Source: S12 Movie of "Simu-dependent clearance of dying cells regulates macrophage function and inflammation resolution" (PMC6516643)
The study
The authors film macrophages in living Drosophila embryos, changing the amount of apoptosis or removing Simu, a receptor for apoptotic cells, and test how macrophages migrate and respond to wounds.

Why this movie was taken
To compare macrophages after a laser wound to the epithelium on the ventral midline, in stage 15 embryos. Left: control (w;;crq-GAL4,UAS-GFP). Right, labelled "simu mutant with no apoptosis": w;simu2;Df(3L)H99,crq-GAL4,UAS-GFP, which lacks Simu and, through the H99 deletion of hid, reaper and grim, apoptosis. GFP (shown in grey) labels macrophages; phagosomes exclude it and appear as dark vacuoles. Frames are maximum projections of spinning-disk z-stacks, every 2 min; the printed clock runs from 0 to 58 min. The sequence repeats: GFP only, then with coloured tracks of cells present at 0 min; the caption also lists a third pass with a subset of tracks, which may not be among the frames seen. The wound is not labelled. Scale bar 20 µm.

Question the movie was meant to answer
How do macrophages move relative to the wound during the hour after wounding, and does this differ between the two embryos?

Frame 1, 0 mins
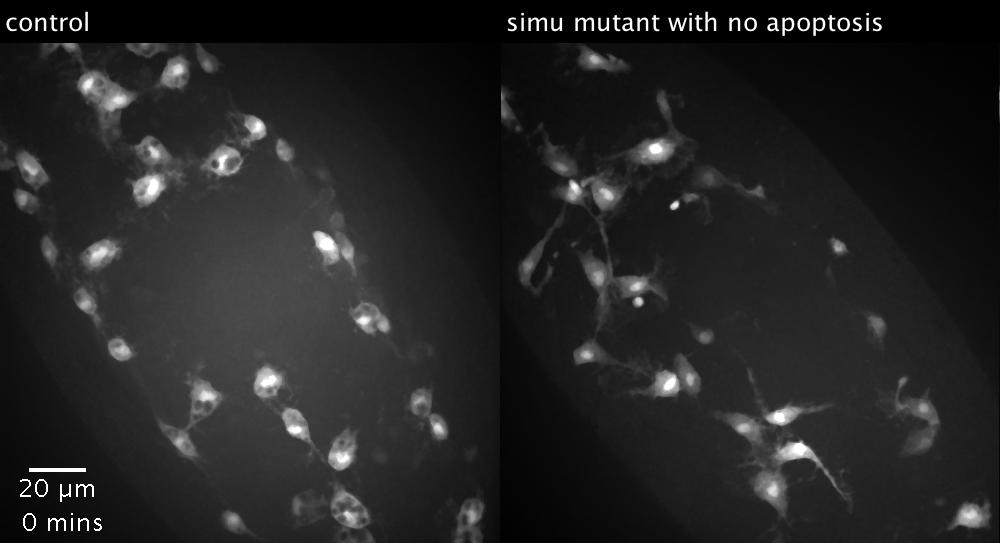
These macrophages (embryonic hemocytes) patrol the space beneath the ventral epithelium, where they both clear apoptotic cells and respond to injury. Simu helps them recognise and engulf corpses by binding phosphatidylserine. In other work on fly embryos, wounding triggers a calcium wave in the epithelium, which activates DUOX to make hydrogen peroxide, and this helps draw macrophages in. Removing Simu in an H99 embryo, where developmental apoptosis is blocked, asks whether the receptor affects wound behaviour even when there are almost no corpses to clear.

At 0 min, control macrophages carry the load of earlier clearance: many are plump and hold one or more GFP-excluding phagosomes, with short, ruffled protrusions. Macrophages in the mutant mostly lack large vacuoles, as expected without corpses, and several are drawn out into long, branched processes. The small, bright, rounded bodies there could be macrophage fragments, but their origin is unclear.

In both embryos macrophages surround a largely cell-free central region, probably including the unlabelled wound, although gaps between the normal macrophage lines could contribute. No macrophages have gathered there yet, so this is the baseline before visible recruitment. The mutant's cells are also unevenly spread, with more on one flank, which matters when comparing arrivals.

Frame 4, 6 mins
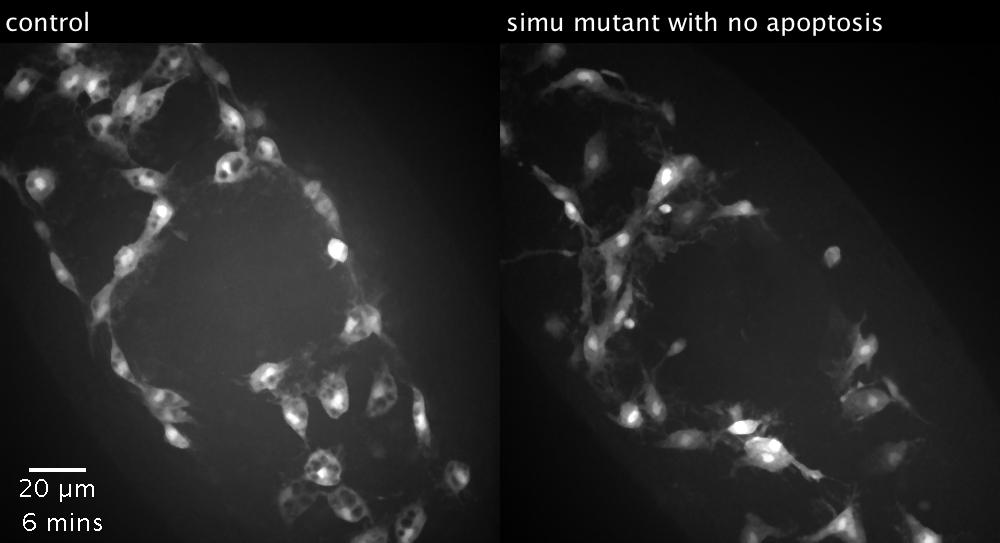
Macrophages in both embryos are now moving in around the wound region, but none has entered its centre. Control cells on one flank shift a few micrometres inward, stretch and join end to end in a chain, while vacuole-laden cells at the posterior or anterior end of the gap advance roughly 15–20 µm toward it. Carrying phagosomes therefore does not prevent movement. Their polarised shapes probably reflect Rac-driven actin protrusion guided by early damage signals such as hydrogen peroxide, although ordinary patrolling could explain some of it.

The mutant responds just as early. Above the crowded flank, macrophages arrive from outside, two by roughly 20 µm, and one on the sparse flank moves in by a similar distance. Cells already on the crowded flank spread fine, ruffled lamellae and slide along the rim, and two draw outward by about 15 µm. Another withdraws its long process from the clear zone. Rapid approach and outward movement thus coexist, with no clear recruitment difference yet. One small, bright body moves with a macrophage, so it is probably attached or held by that cell.

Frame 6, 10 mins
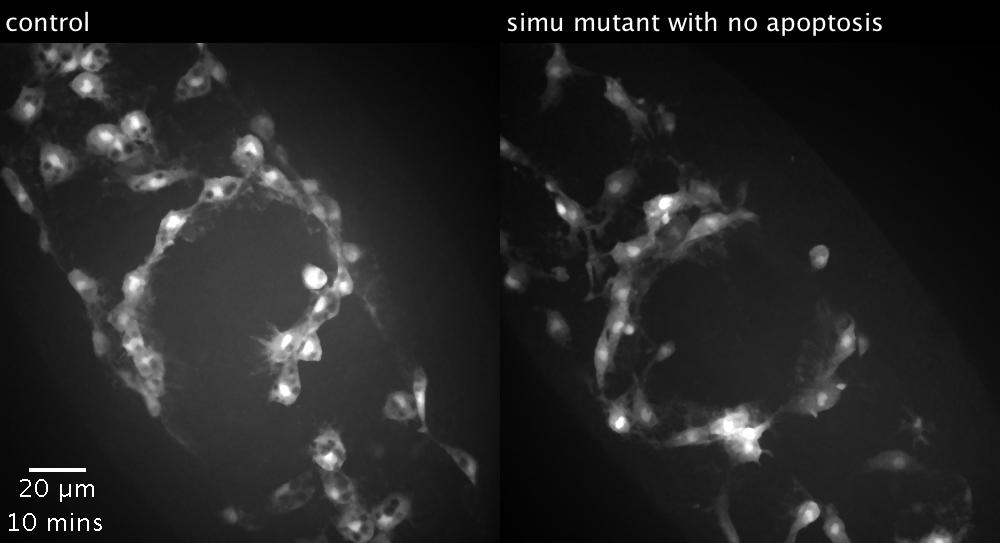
The macrophages are now organising around the wound region in both embryos, which makes directed recruitment more likely than ordinary patrolling. In the control, neighbouring cells connect into a nearly continuous arc, with thin, ruffled lamellae on its inner side. Opposite the long chain, a vacuole-laden group advances roughly 10–20 µm inward, its leading cell bristling with filopodia, and a bright, rounded macrophage moves about 12 µm into the clear zone. Cells at the end of the chain slide about 13 µm along the rim, so the chain bunches as it spreads. The arc could mark a wound edge that resists entry, but without a wound label it might equally be a stage of approach.

The mutant's crowded-flank macrophages also flatten along the rim, joined by recruits moving in 11–14 µm from one end, and two on the sparse flank move inward, one by about 18 µm. These cells can therefore respond early without Simu or apoptosis, but their ring keeps a wide gap on the sparse side. Because they began unevenly spread, that gap alone does not show weaker attraction.

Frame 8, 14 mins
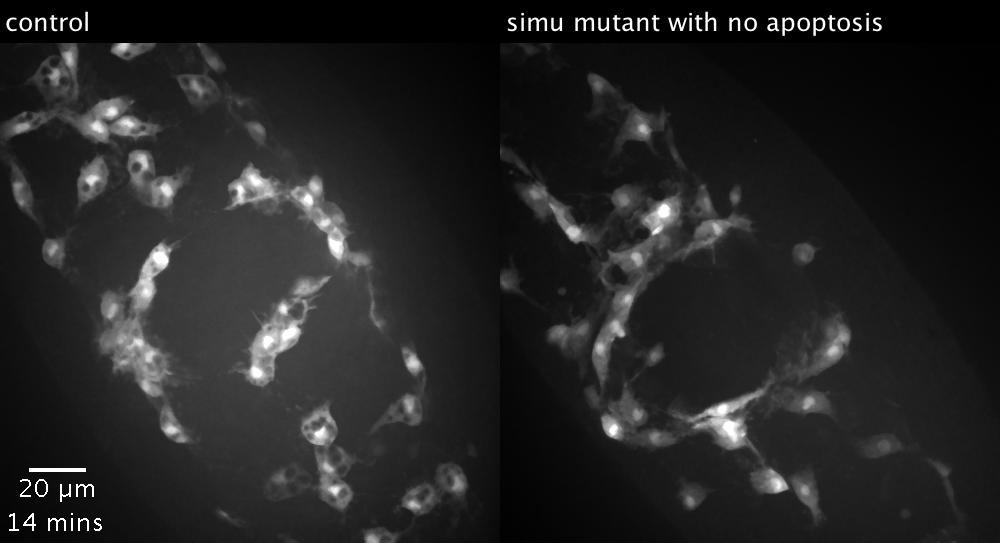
The control macrophages break their arc into separate groups, so it is a transient line of contacts. The link near its apex thins by 12 min and parts by 14 min, and the cells on either side draw apart along the rim, one by roughly 10 µm. The inner group also separates from the arc but advances another 7–8 µm, keeping its vacuoles and filopodia. In other fly macrophages, collisions build tension across contacts, which is then released as cells repel each other; contact repulsion probably contributes here, though contraction or attraction could also break the links. This weakens the idea that the arc traces a fixed wound edge.

The mutant's macrophages instead join more of their ring. Cells near one end of the clear zone stretch a long process toward a sparse-flank macrophage, whose broad lamella reaches back. Two cells behind them move inward by roughly 13–18 µm, so recruitment continues without Simu or apoptosis. The centre remains open in both embryos.

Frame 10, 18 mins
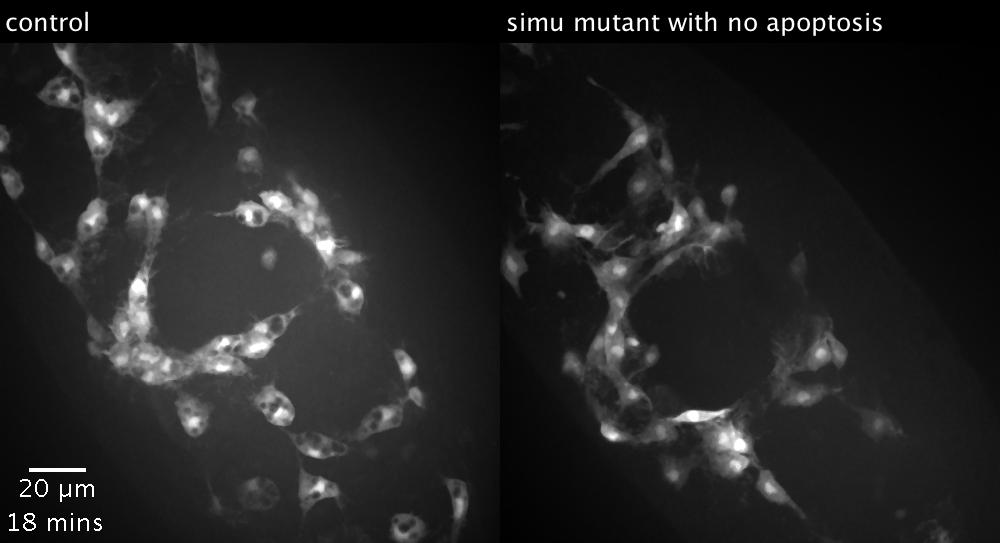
The control macrophages are closing their ring by linking separate groups. By 16 min, fine processes bridge the inner group and the flank cluster; by 18 min a compact chain replaces them as the inner group shifts roughly 13 µm toward the cluster, mostly along the clear zone's edge rather than into it. Actomyosin contraction through the contacts could pull them together, although active crawling would look similar. This encounter does not produce the repulsion I suggested earlier. A vacuole-filled cell behind them advances about 17 µm, and the flank chain reaches a neighbouring pair by a long process. The rounded macrophage that had entered the clear zone probably sits at the tip of the inner group at 16 min; by 18 min that tip has lost its bright cap and a dim, rounded body lies alone inside the ring. It may be the same cell at another depth, but its identity is uncertain.

In the mutant, the bridge to the sparse-flank macrophage thins and breaks by 18 min, leaving a compact spindle cell while others bunch behind it. Links therefore form and fail in both embryos, and neither centre has filled.

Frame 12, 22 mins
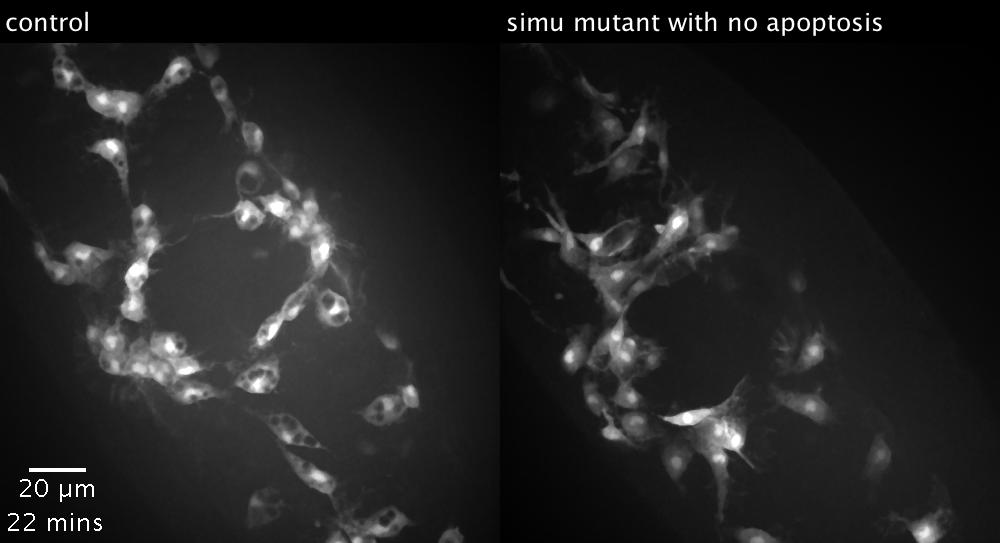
The control macrophages are redistributing along the ring by exchanging contacts, while its centre stays open. Two cells at one end of the joined chain reach the opposite cluster with a thin process, part from their former neighbours by 20 min and stretch into spindles. The leader ends roughly 14 µm closer to that cluster. Meanwhile the long flank chain breaks from the main group and shortens into a compact row. Actomyosin tension through these contacts probably contributes, though crawling or contact repulsion could also separate cells. Vacuole-laden cells outside still move roughly 8–12 µm toward the rim, so recruitment continues. The dim inner body fades without filling the centre, supporting a different depth.

In the mutant, a spindle cell spans about 35 µm at 20 min, then shortens and spreads a ruffled edge toward the sparse flank. Nearby cells stay on the rim, but at least two farther out move away, by about 12–17 µm. The response is therefore mixed; inward movement is clearer in the control over this interval.

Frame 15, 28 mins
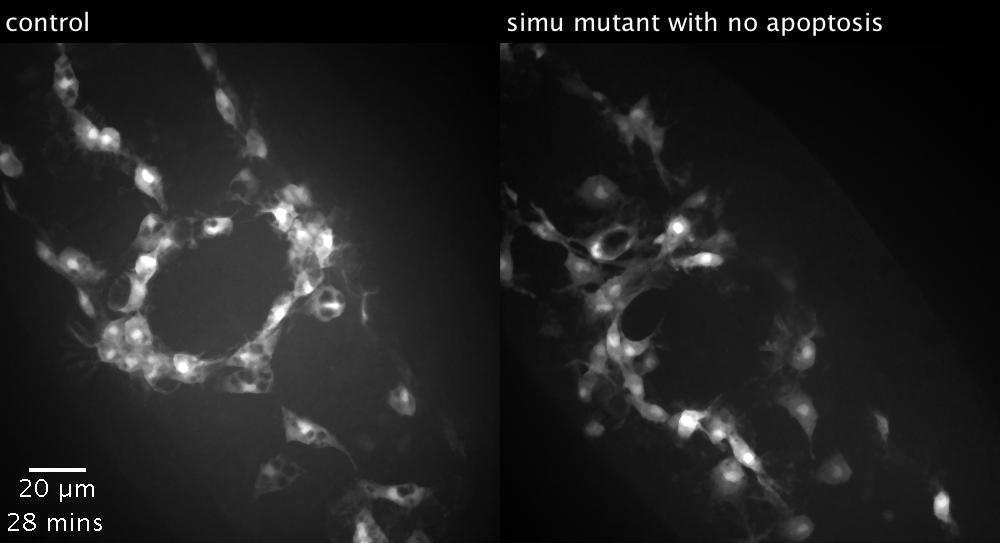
The control macrophages nearly complete their ring, turning separate contacts into a continuous border. A vacuole-bearing cell's long process meets a process from the flank chain by 24 min, and its body then follows, shifting about 11 µm over the interval. Traction or contraction along this bridge is plausible. Elsewhere the flank chain joins its neighbouring cluster, and the spindle pair meets vacuole-laden cells. An outer macrophage moves roughly 16 µm toward the rim, so recruitment continues. The cells now outline a smooth, empty oval. This revives the wound-edge idea I weakened at 14 min: individual links are transient, but the boundary may be real.

In the mutant, cells on the crowded flank also link into a chain as the lower group withdraws its inward spike. One macrophage curls a thin process into the clear zone; it could be a phagocytic cup or simply exploration. Sparse-flank cells keep ruffling with little advance, so their side remains open. A large GFP-excluding space persists in one mutant macrophage, possibly a phagosome containing non-apoptotic material.

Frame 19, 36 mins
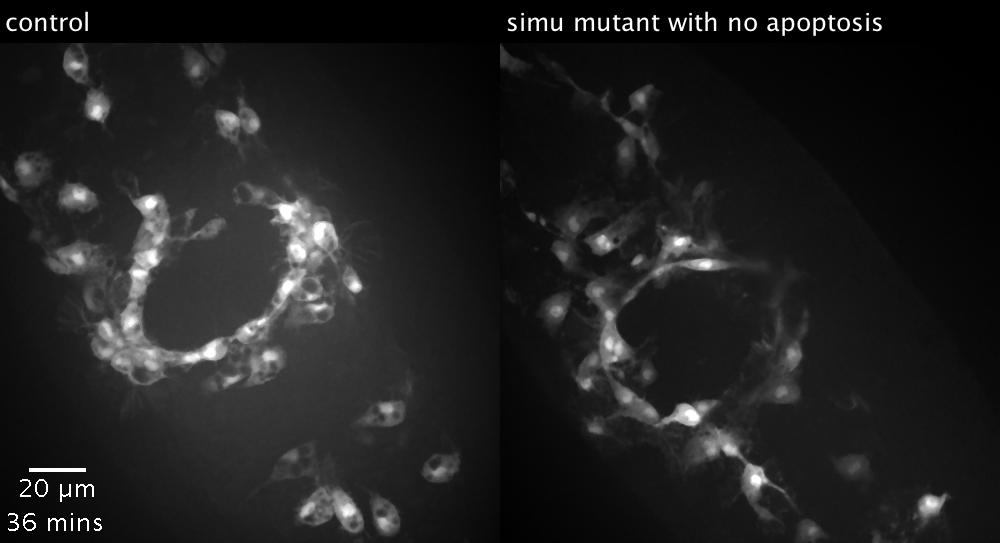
Macrophages in both embryos now outline a similar smooth, empty oval, strengthening the idea that a shared wound boundary shapes them. In the control, rim cells flatten into a thin row while recruits arrive from outside: one vacuole-bearing macrophage travels about 25 µm to the rim's outer face, and a spindle cell breaks from an outer pair and joins the row by 34 min. That pair splits, one cell moving away and one inward, so contact repulsion may mix with attraction. The nearly closed end reopens as its leading cell thins on a stalk.

The mutant now borders most of its clear zone. One macrophage stretches along the edge toward the sparse flank, where cells shift several micrometres inward and extend processes. Ring formation therefore does not require Simu or apoptosis, though this border is thinner.

The curled process withdraws by about 32 min, favouring exploration over engulfment. The large GFP-free space disappears by 34 min, so it may have been a gap enclosed by a process rather than a phagosome.

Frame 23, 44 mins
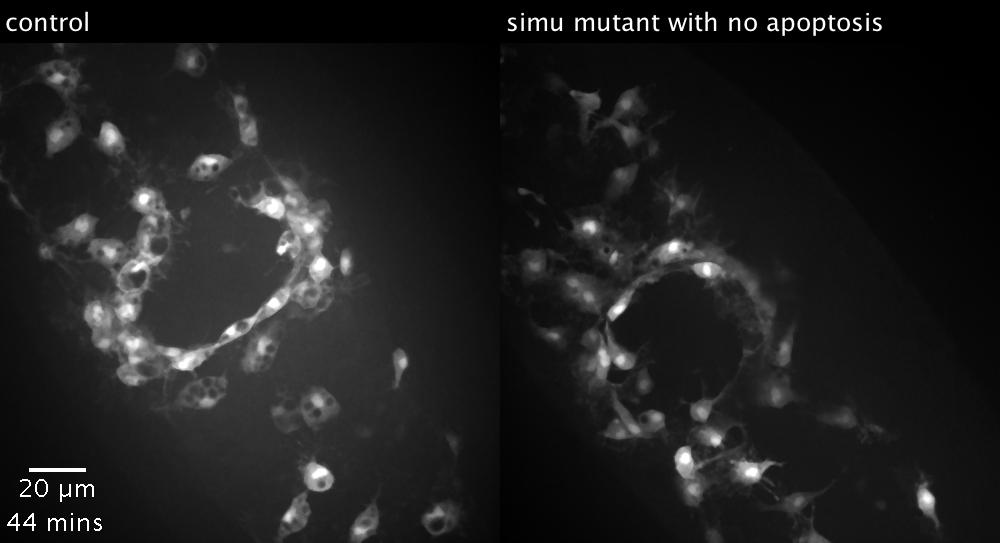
Macrophages in both embryos are now holding and tightening the border rather than filling the centre. In the mutant, the border extends across the formerly sparse side: cells spread a broad, thin arc around the clear zone, and another macrophage sends a fine process along the remaining edge. The mutant can therefore nearly complete a ring, just later and with thinner cover than the control, though its uneven start may explain the delay. One bright cell apparently drops back from the rim by roughly 15 µm, so leaving continues too.

In the control, the stalked cell shortens to a knob, dims by 42 min and is gone from its place at 44, leaving a small fragment on the rim and one end of the ring open. At 44 min a faint body with a fine process appears inside the opening, so the cell has probably let go and is crossing at another depth rather than retracting. Nearby, a vacuole-bearing macrophage advances about 17 µm toward the gap, while a more distant one travels roughly 24 µm toward the ring. Rim cells stretch into a thin, beaded row. A cavity about 7 µm across becomes clear in one rim cell by 42 min and persists, so it is probably a phagosome; wound debris or an older corpse could fill it.

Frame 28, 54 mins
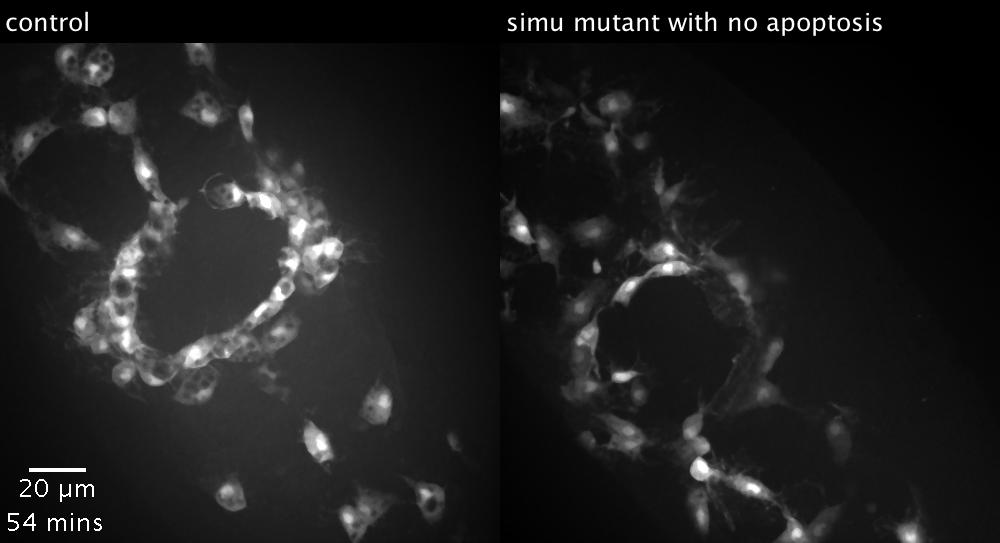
The control macrophages are consolidating their ring while the mutant's thins in places. In the control, the faint body inside the opening nears the opposite arm at 46 min, where fine processes reach toward it, and is no longer separate by 48, so a macrophage has probably crossed and joined that arm. The vacuole-bearing cell at the open end reaches the rim and links to its neighbour by 50 min, narrowing the gap. It holds a curled process ahead of it from about 50 min, looped at 52 but open again at 54, so it could be an attempted phagocytic cup or an exploring lamella. Another vacuolated macrophage covers roughly 26 µm to the rim, mostly after 46 min, and the beaded row thickens as cells pack against it. Yet one cell at the gap's other end stretches outward by about 10 µm, so attraction does not hold every cell.

In the mutant, a rim cell slides about 11 µm back toward the crowded flank, and one side breaks up around a small, spiky cell left inside. Elsewhere, one macrophage approaches a cluster, then moves outward still linked in a chain, perhaps through contact repulsion. The mutant's border is therefore less stable here, but one embryo cannot establish the cause.

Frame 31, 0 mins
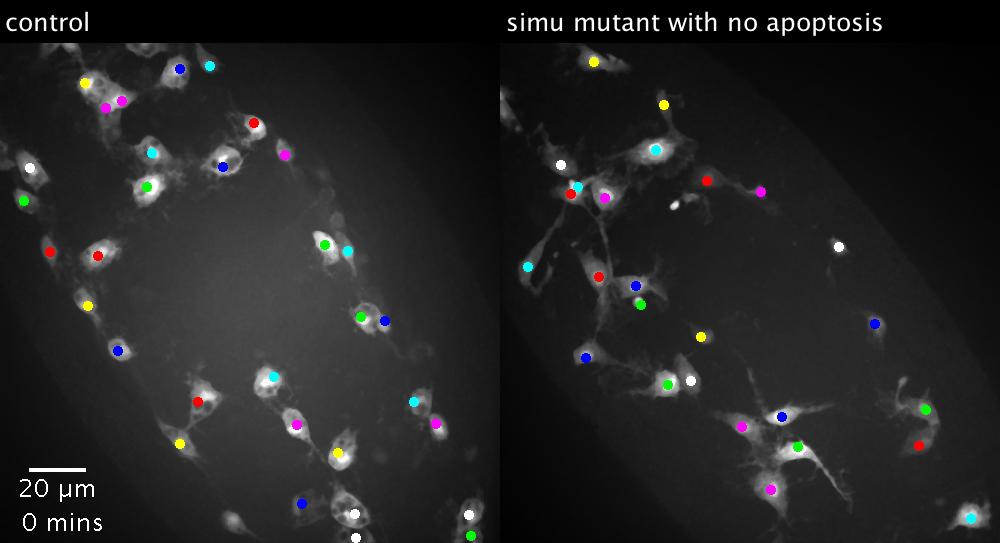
The control macrophages keep their ring through 58 min. Recruits link end to end into a file leading to one edge of the opening, while another cell reaches the opposite arm with a long, thin process. The cell at the gap curls around a space about 13 µm wide, nearly closed at 56 min but open by 58 as it loosens from its neighbour. An oversized phagocytic cup remains possible, but no captured target is visible. The mutant's border stays patchier: one macrophage rounds up on the rim, and the small inner cell draws closer to crowded-flank cells.

The sequence then restarts at 0 min, so the scattered macrophages have not dispersed. Dots mark about 32 starting cells in the control and 26 in the mutant, so initial supply may contribute to the thinner border. Following them can separate attraction from retention: whether macrophages fail to arrive, or arrive and leave. One small, bright mutant body has no dot, fitting a fragment, though another is tracked.

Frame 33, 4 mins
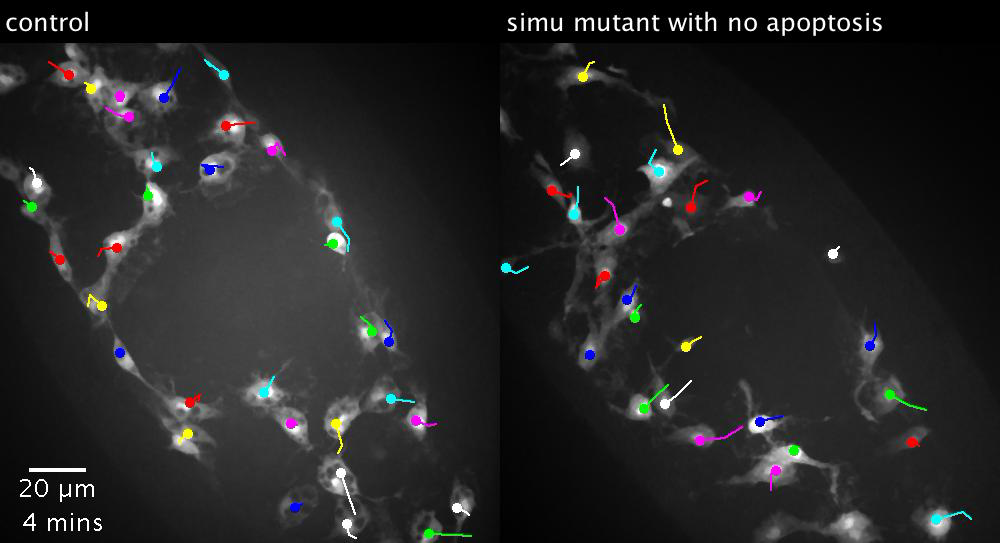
The tracks show that recruitment begins within 4 min in both embryos, but the cells do not respond as one. In the control, vacuole-laden macrophages beyond one end of the clear zone move inward, one by about 15 µm (almost 4 µm/min), and neighbours follow by 7–10 µm. Cells already at the rim mostly shuffle or slide along it while links form between them, and a few edge slightly outward. Starting distance therefore probably shapes how far each cell travels.

The mutant's macrophages also approach quickly, one by about 16 µm and a sparse-flank cell by about 14 µm, so early attraction and speed do not obviously require Simu or apoptosis. On the crowded flank, however, two neighbours move outward in parallel by about 12 µm. Tension through contacts or local tissue movement could carry them; a nearby cell stays still, arguing against whole-embryo drift. The tracked small body moves with its macrophage, supporting attachment.

One control track starts only at 2 min, so the tracked set is not strictly the starting population.

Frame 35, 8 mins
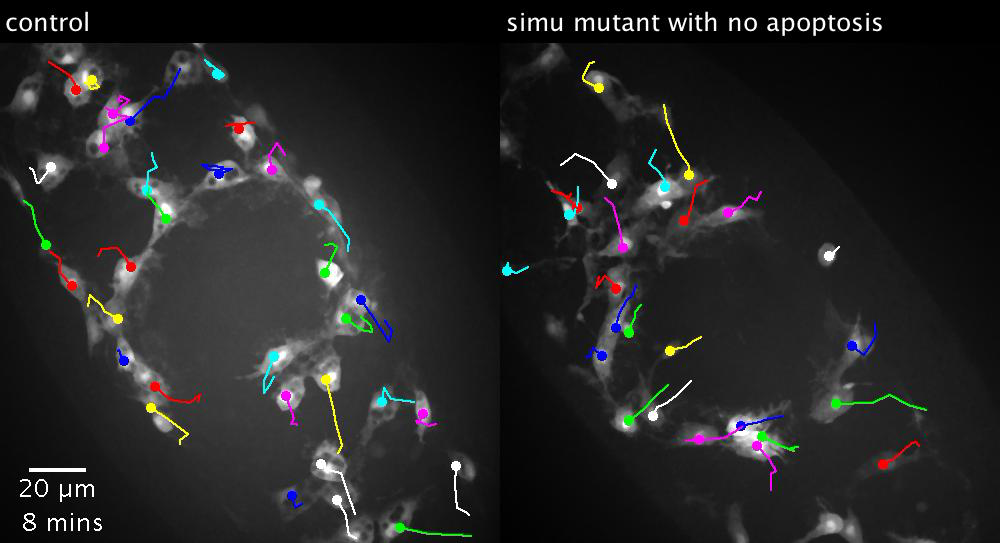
The macrophages in both embryos are turning early attraction into a ring, and the tracks show that much of their travel runs along the rim. In the control, vacuole-laden cells beyond the open end press 10–16 µm inward; their leader first backs off, then reverses. By 8 min a vacuolated cell at the apex, which shuttles with little net travel, flattens and links to both neighbours. Two cells at the end of the flank chain slide about 14–16 µm along it. Contact-transmitted contraction probably helps, though crawling could do the same.

The mutant's fastest sparse-flank cell advances about 19 µm, over 30 µm since the start, so sustained, rapid approach is possible without Simu or apoptosis. Cells near one end gather into a ruffled cluster, one moving inward by about 11 µm. The outward-moving pair slows after 6 min, and one outlying cell leaves view, so the response remains mixed.

